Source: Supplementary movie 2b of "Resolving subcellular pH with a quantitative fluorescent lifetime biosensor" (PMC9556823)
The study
The authors use the pH-dependent fluorescence lifetime of the protein mApple, fused to proteins that traffic to chosen compartments, with automated vesicle detection (StarDist) to measure pH in individual vesicles of live cells.

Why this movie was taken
It belongs to a pair for the bafilomycin A1 (V-ATPase inhibitor, 100 nM) experiment. This one is probably the untreated control; the file does not state the condition. Live NIH-3T3 mouse fibroblasts express TMEM106b-mApple, a late endosome/lysosome marker. Left: confocal lifetime image coloured by pH (blue low, red high). Middle: automatically detected vesicles, each coloured by its pH, with a colour scale. Right: phasor plot of the lifetimes; plot colour shows photon frequency (blue low, red high), and the overlaid rainbow line appears to be the pH calibration; positions further right mean lower pH. The clock runs from 0 to 60 min over 13 frames, so about 5 min apart. Scale bar probably 10 µm, as in the matching figure.

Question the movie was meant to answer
What happens, if anything, to the pH of the labelled vesicles over one hour of imaging in this condition?

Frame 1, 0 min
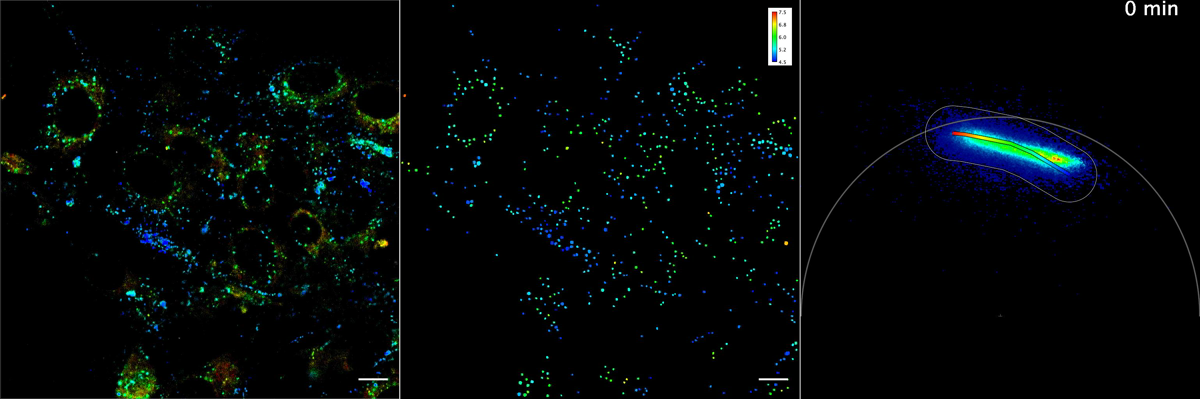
These fibroblasts keep their late endosomes and lysosomes acidic by a continuous balance: V-ATPases use ATP to pump protons into the lumen, counter-ion fluxes limit the opposing voltage, and protons leak back out. The acidity activates hydrolases and drives transporters. TMEM106b carries mApple to these organelles, and because the pH reading comes from fluorescence lifetime, it should depend little on how much reporter each vesicle holds. Bafilomycin would stop the pump and let the leak win; this movie, probably the untreated partner, asks whether pH holds without that block.

At the start the pumps appear to be working. Most detected vesicles read from about pH 4.5 to 6, and the phasor cloud has a dense peak toward its acidic end. The population is not uniform: the most acidic vesicles crowd into elongated clusters and scatter through the cytoplasm, while many vesicles ringing the dark, unlabelled nuclei are milder. This spread probably reflects differences in maturation, or in pump and leak activity, between organelles and cells. A diffuse, near-neutral signal hugs several nuclei, probably newly made TMEM106b in the ER and Golgi on its way to lysosomes; its blending with vesicle light could make some perinuclear vesicles read less acidic than they are.

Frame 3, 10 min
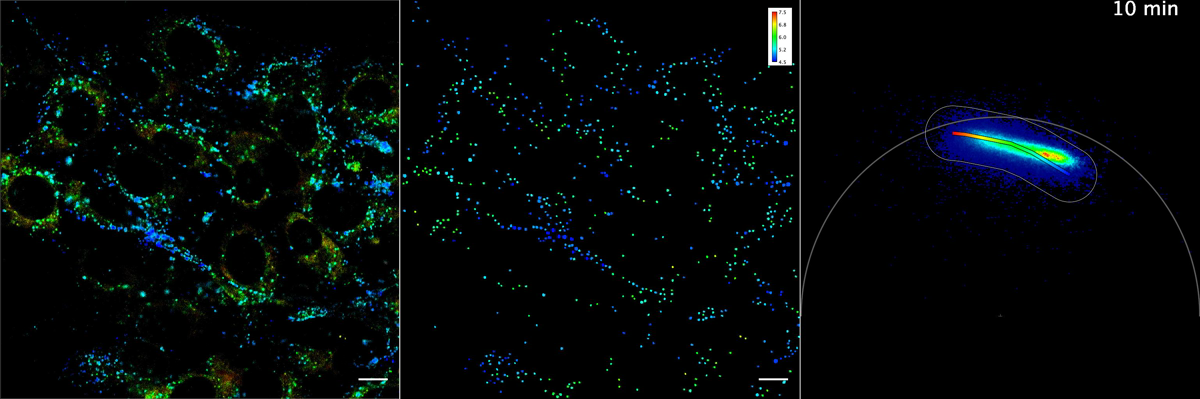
The pumps are still matching the proton leak: after ten minutes the vesicles remain mostly between about pH 4.5 and 6 (median near 5.2, as at the start), and the phasor peak stays at its acidic end. What changes is the mild tail, and it shrinks: the near-neutral arm of the cloud recedes and vesicles above pH 6 fall from about 10% to 5%, mostly by 5 min. That is the opposite of pump failure, but a changed sample or settling of the preparation could cause it as easily as real acidification. In other cells, V-ATPase block lets lysosomes alkalinise over minutes to tens of minutes, so this early stability fits an untreated control but does not yet prove it.

The differences within the population persist too. The same strongly acidic cluster stays acidic while milder vesicles still ring the nuclei, which suggests a maintained difference between organelles or cells rather than momentary noise. By 10 min this cluster continues into a file of acidic vesicles, probably lined up along microtubules in a narrow cell process. Motor transport may contribute, but several nuclear outlines also become clearer, so a focus shift probably brought different vesicles into the optical section. Most individual organelles therefore cannot be followed reliably; the evidence for steady pH is at the population level.

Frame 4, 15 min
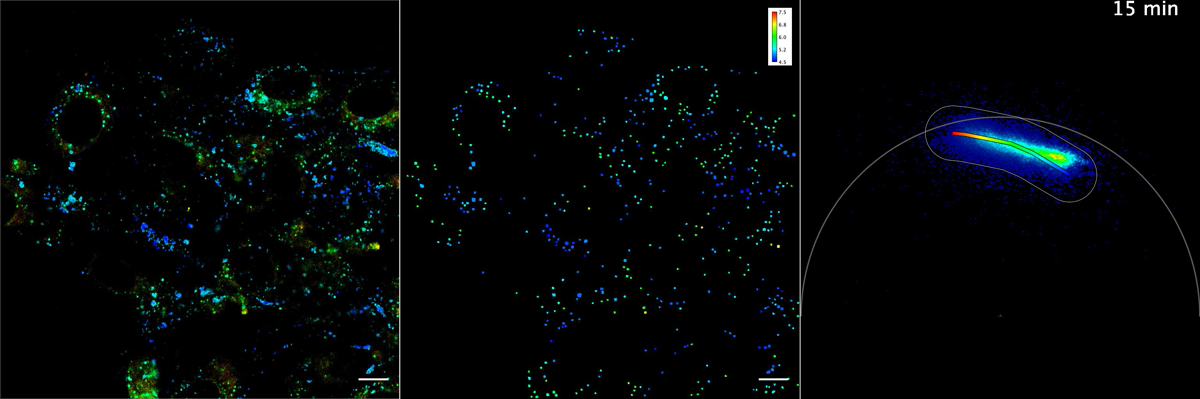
The proton balance still holds: the late endosomes and lysosomes now in view again read mostly about pH 4.5 to 6, and the phasor peak stays at its acidic end. The peak is less intense, probably because less labelled material lies in the optical section; photobleaching could add to this, but neither means lost acidity, since pH is read from lifetime.

The strongly acidic cluster remains acidic, but the file leading from it has largely disappeared, and several central cells have lost their perinuclear rings while a cell near the top shows a sharper one. So many simultaneous changes within five minutes fit a focus shift better than coordinated motor transport, which weakens the transport reading of that file. Finding a similar pH range in a partly different sample of vesicles suggests that acidity is general here. A few isolated vesicles read near pH 6.5, perhaps immature endosomes or vesicles blended with biosynthetic signal, too few to signal pump failure.

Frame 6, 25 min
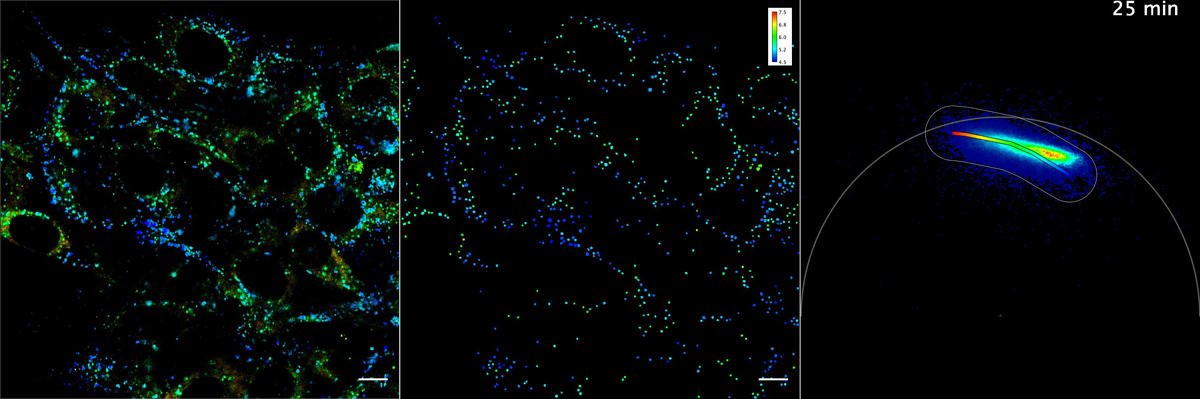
The pumps are still keeping pace with the leak at 25 min: most late endosomes and lysosomes read about pH 4.5 to 6, and the phasor peak stays near its acidic end. The few vesicles near pH 6.5 have not multiplied, so nothing suggests that acidity is failing organelle by organelle.

The strongly acidic cluster is again joined to its file of acidic vesicles, and many nuclei regain perinuclear rings, mostly between 20 and 25 min. This joint return supports a focus shift and suggests that the file was there all along, its lysosomes probably held along a narrow cell process. The phasor peak brightens too, so the earlier dimming came mainly from less labelled material in the section, not from photobleaching.

Near-neutral, diffuse signal beside several nuclei is also plainer, consistent with a biosynthetic ER/Golgi pool coming into the section rather than lysosomes alkalinising.

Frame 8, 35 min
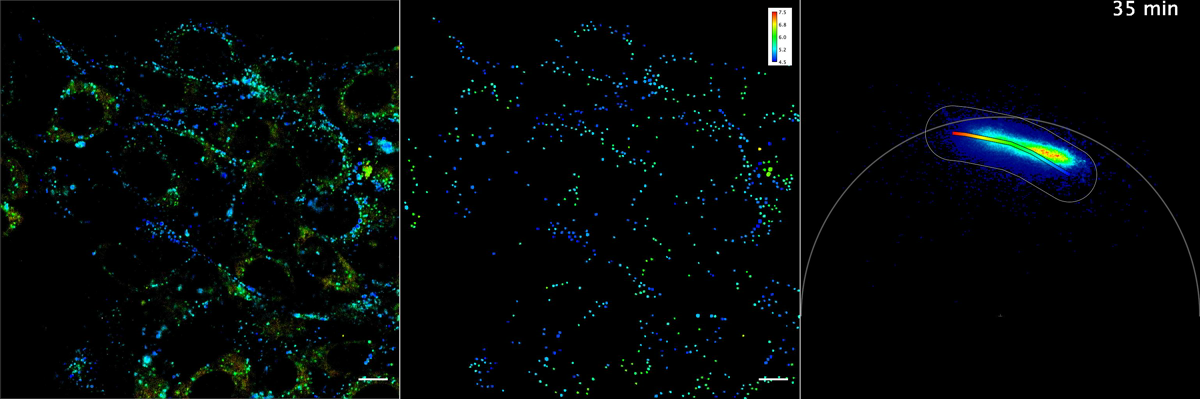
The late endosomes and lysosomes remain mostly near pH 4.5 to 6 at 35 min, so proton pumping still offsets leak. The dense part of the phasor cloud stretches slightly toward neutral, but its acidic end stays populated. Diffuse near-neutral signal is plainer around a few nuclei, and milder vesicles show near the bottom, so a changed mix of organelles in the section explains this better than general alkalinisation.

One cell carrying mild vesicles and near-neutral perinuclear signal moves steadily out of the field between 25 and 35 min while its neighbours largely stay put, which looks like fibroblast migration rather than refocusing. The curved file of acidic vesicles near it thins progressively, through cell movement, focus or both.

A large, probably single organelle or tight cluster beside a neighbouring nucleus appears to persist throughout near pH 5, a modest exception to my earlier view that individual structures cannot be followed. The strongly acidic cluster thins yet stays acidic.

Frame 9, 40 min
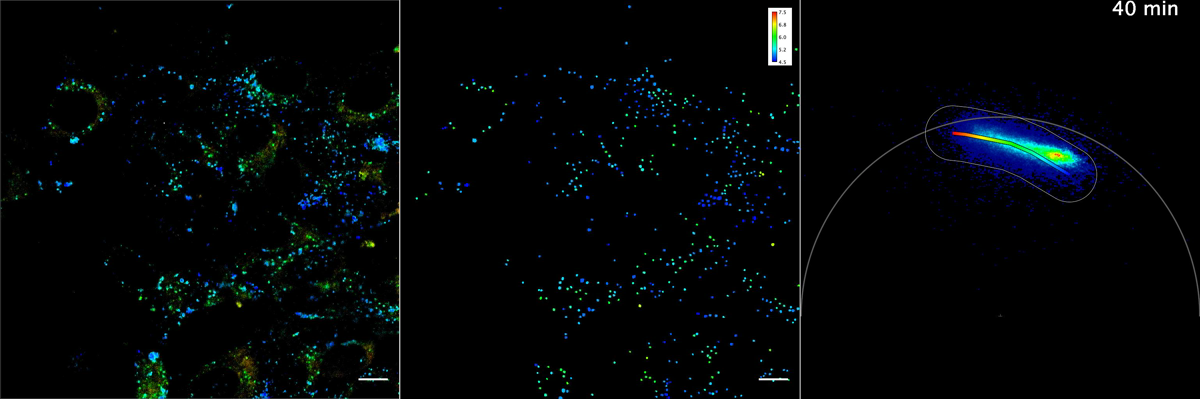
The pumps still hold the late endosomes and lysosomes mostly near pH 4.5 to 6 at 40 min, although a largely different set is now in view. The phasor peak is again compact at its acidic end, so the stretch toward neutral at 35 min was temporary, as expected from a changed organelle mix and not from lasting proton loss.

On the right, one cell shows the cause best: its perinuclear ring breaks up, while a blurred acidic patch over its nucleus resolves, in the same place, into separate acidic vesicles. The section has probably moved above or below that nucleus, revealing a lysosome cluster already present. The original acidic cluster and several rings drop out without first turning neutral. Alkalinisation should brighten mApple, so fading argues for loss from focus.

The large organelle or cluster beside the left nucleus persists near pH 5. A mild structure on the right also stays near pH 6 to 6.5, supporting lasting differences between compartments.

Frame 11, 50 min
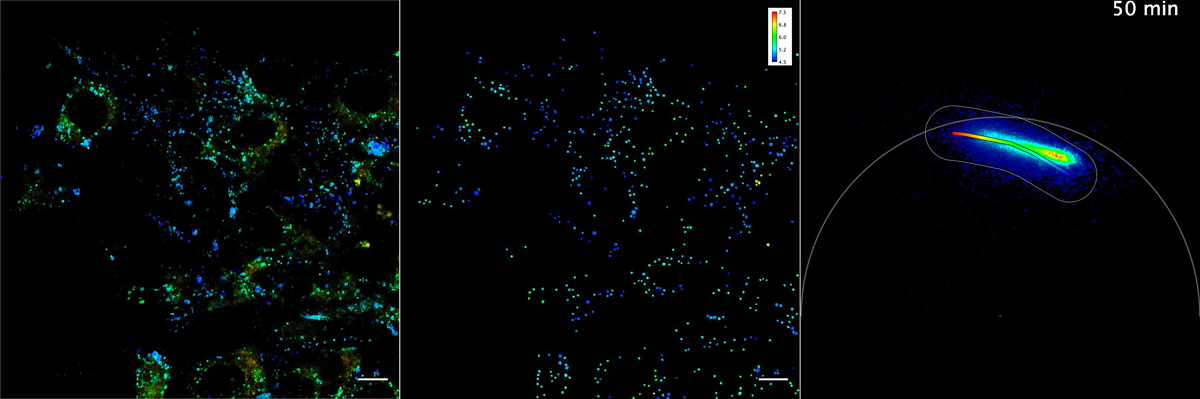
V-ATPase pumping still balances the leak at 50 min: most late endosomes and lysosomes read about pH 4.5 to 6, with a median near 5.1. The dense phasor ridge again stretches modestly toward neutral, but its acidic end stays populated and the detected vesicles do not follow: the share above pH 6 is, if anything, lower than at 40 min. The stretch therefore probably reflects more moderately acidic vesicles in the section, including a plainer ring at the upper left nucleus, rather than proton loss. A thin remnant of the original strongly acidic cluster comes back into view by 50 min, still strongly acidic, so its earlier disappearance was not alkalinisation.

On the right, the patch of acidic vesicles that resolved by 40 min flattens by 45 min and is scattered by 50 min, yet its visible members stay strongly acidic. Motor transport could be spreading them, though a continuing focus shift could look the same. A large acidic cluster (about pH 4.9) and a small structure near pH 6.5 on this side keep their contrasting readings across this interval. They could be compartments with different pH set points, unless the mild one is not a lysosome at all.

The upper left nucleus shifts about 3 µm inward between 45 and 50 min (taking the scale bar as 10 µm), probably as the cell moves. The large organelle or cluster beside it, still near pH 5, shifts inward with it at the lower edge of the ring.

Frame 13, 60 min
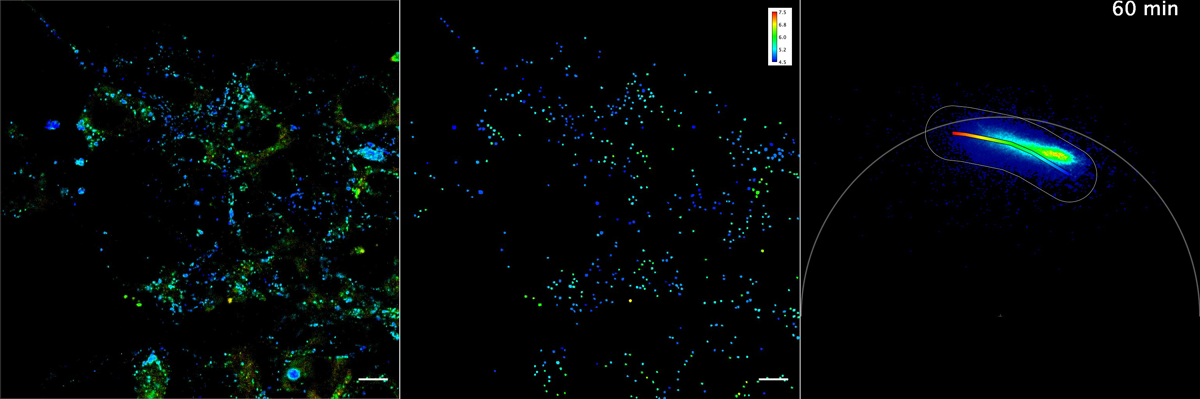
V-ATPase pumping has probably matched proton leak for the full hour: at 60 min most late endosomes and lysosomes still read about pH 4.5 to 6, with a median near 5.0. The phasor peak is weaker but remains at its acidic end, and isolated vesicles near pH 6.5 to 7 remain rare. This supports an untreated control, although this movie alone cannot show that the acidity depends on the pump.

The upper left cell keeps moving inward, supporting migration, while an acidic cluster persists on its outer side. The large body near pH 5 that had moved inward with its nucleus until 50 min is now clearly separated from the ring, so it is not carried along with the perinuclear lysosomes. A straight file of acidic vesicles extends outward from this cell and is plain again by 60 min. The same line was already visible at 0 and 10 min and from 25 to 35 min, so it has come back into the section rather than formed anew. Its lysosomes probably lie along microtubules in a narrow process, perhaps a trailing one, and their low pH shows that acidity is not confined to perinuclear lysosomes.

A round acidic body about 4 µm wide appears near the bottom by 55 min. At 60 it has a milder rim around a more acidic centre, but the centre is not dark, so it is not a plainly hollow vacuole. It could be a swollen lysosome with reporter inside, a tight cluster or cell debris entering the section; its origin is unresolved.

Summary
Late endosomes and lysosomes stay acidic because V-ATPases pump protons in as fast as they leak out, with counter-ion fluxes limiting the opposing voltage. The low pH supports hydrolases and proton-coupled transport. mApple on TMEM106b reports this balance through its lifetime.

From 0 to 60 min about 90% or more of detected vesicles read between pH 4.5 and 6, with a median that goes from about 5.2 to 5.0. The dense part of the phasor cloud changed in length, compact at 15 and 40 min and longer at 25 to 35 and 50 min, but always kept its acidic end. The near-neutral arm, strongest at 0 min and much reduced by 5 min, probably came largely from newly made TMEM106b in the ER and Golgi.

The organelles in view changed more than their pH. Perinuclear rings and acidic files faded at 15 min, returned by 25 min and changed again at 40 min, mostly through probable focus shifts: the view at 10 min resembles that at 25 min more than that at 15 min. Some cells also seem to have migrated: one left the field between 25 and 35 min, and the upper left cell moved inward from 45 min. An acidic file outside that cell was seen at 0, 10 and 25 to 35 min and again by 60 min.

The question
The vesicles show no alkalinisation over the hour. The share above pH 6 falls from about 10% at 0 min to 5% by 5 min and 3% at 60 min. This slight acidward drift probably reflects a changed sample or settling more than deeper acidification; the partner movie shows a similar early step.

The partner (movie 2a) shows what pump failure looks like with the same reporter. Its vesicles also start acidic, at a median near pH 5.4, then leave that range after about 10 min and reach about 5.9 by 20 min and 6.5 by 60 min, with the phasor peak sliding to the neutral end. Almost no vesicle there reads below pH 4.9 after 15 min, whereas here about a third still do at 60 min. The contrast makes this very probably the untreated control and, if the partner received bafilomycin, shows that steady acidity needs V-ATPase activity. Individual vesicles are answered only partly, because focus and movement replace most of them, but one large body near pH 5 and one acidic cluster can be followed throughout and hold their pH.

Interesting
First, vesicles ringing nuclei read milder than the rest (medians about 5.5 and 5.1 at 0 min, 5.2 and 5.0 later). In U2OS cells the reverse holds: lysosomal pH rises with distance from the nucleus (PMC12864862). Fibroblasts may differ, or ER/Golgi signal may blend into perinuclear readings. I am fairly sure of the pattern, less of its cause. Blocking synthesis with cycloheximide, co-labelling ER and Golgi, and repositioning lysosomes would test it.

Second, neighbouring compartments on the right keep contrasting pH: a cluster near 5 throughout, and a small structure near 6.3 to 6.9 whenever it is in view. They could differ in maturity, pump assembly or leak, or the mild one may not be a lysosome. I am confident of the contrast, less of their identity. Z-stack tracking with LAMP1, Rab7 and V-ATPase V1 labels would help.

Third, a round acidic body about 4 µm wide appears near the bottom at 55 min; at 60 it has a milder rim and a bright, more acidic centre. Ectopic TMEM106B enlarges lysosomes in lung cancer cells (PMC6048095), but a hollow ring would be expected if the reporter stayed in the membrane, so a cluster, debris or reporter released into the lumen remain possible; confidence is low. Membrane and dextran labelling, z-stacks and lower expression could distinguish these.

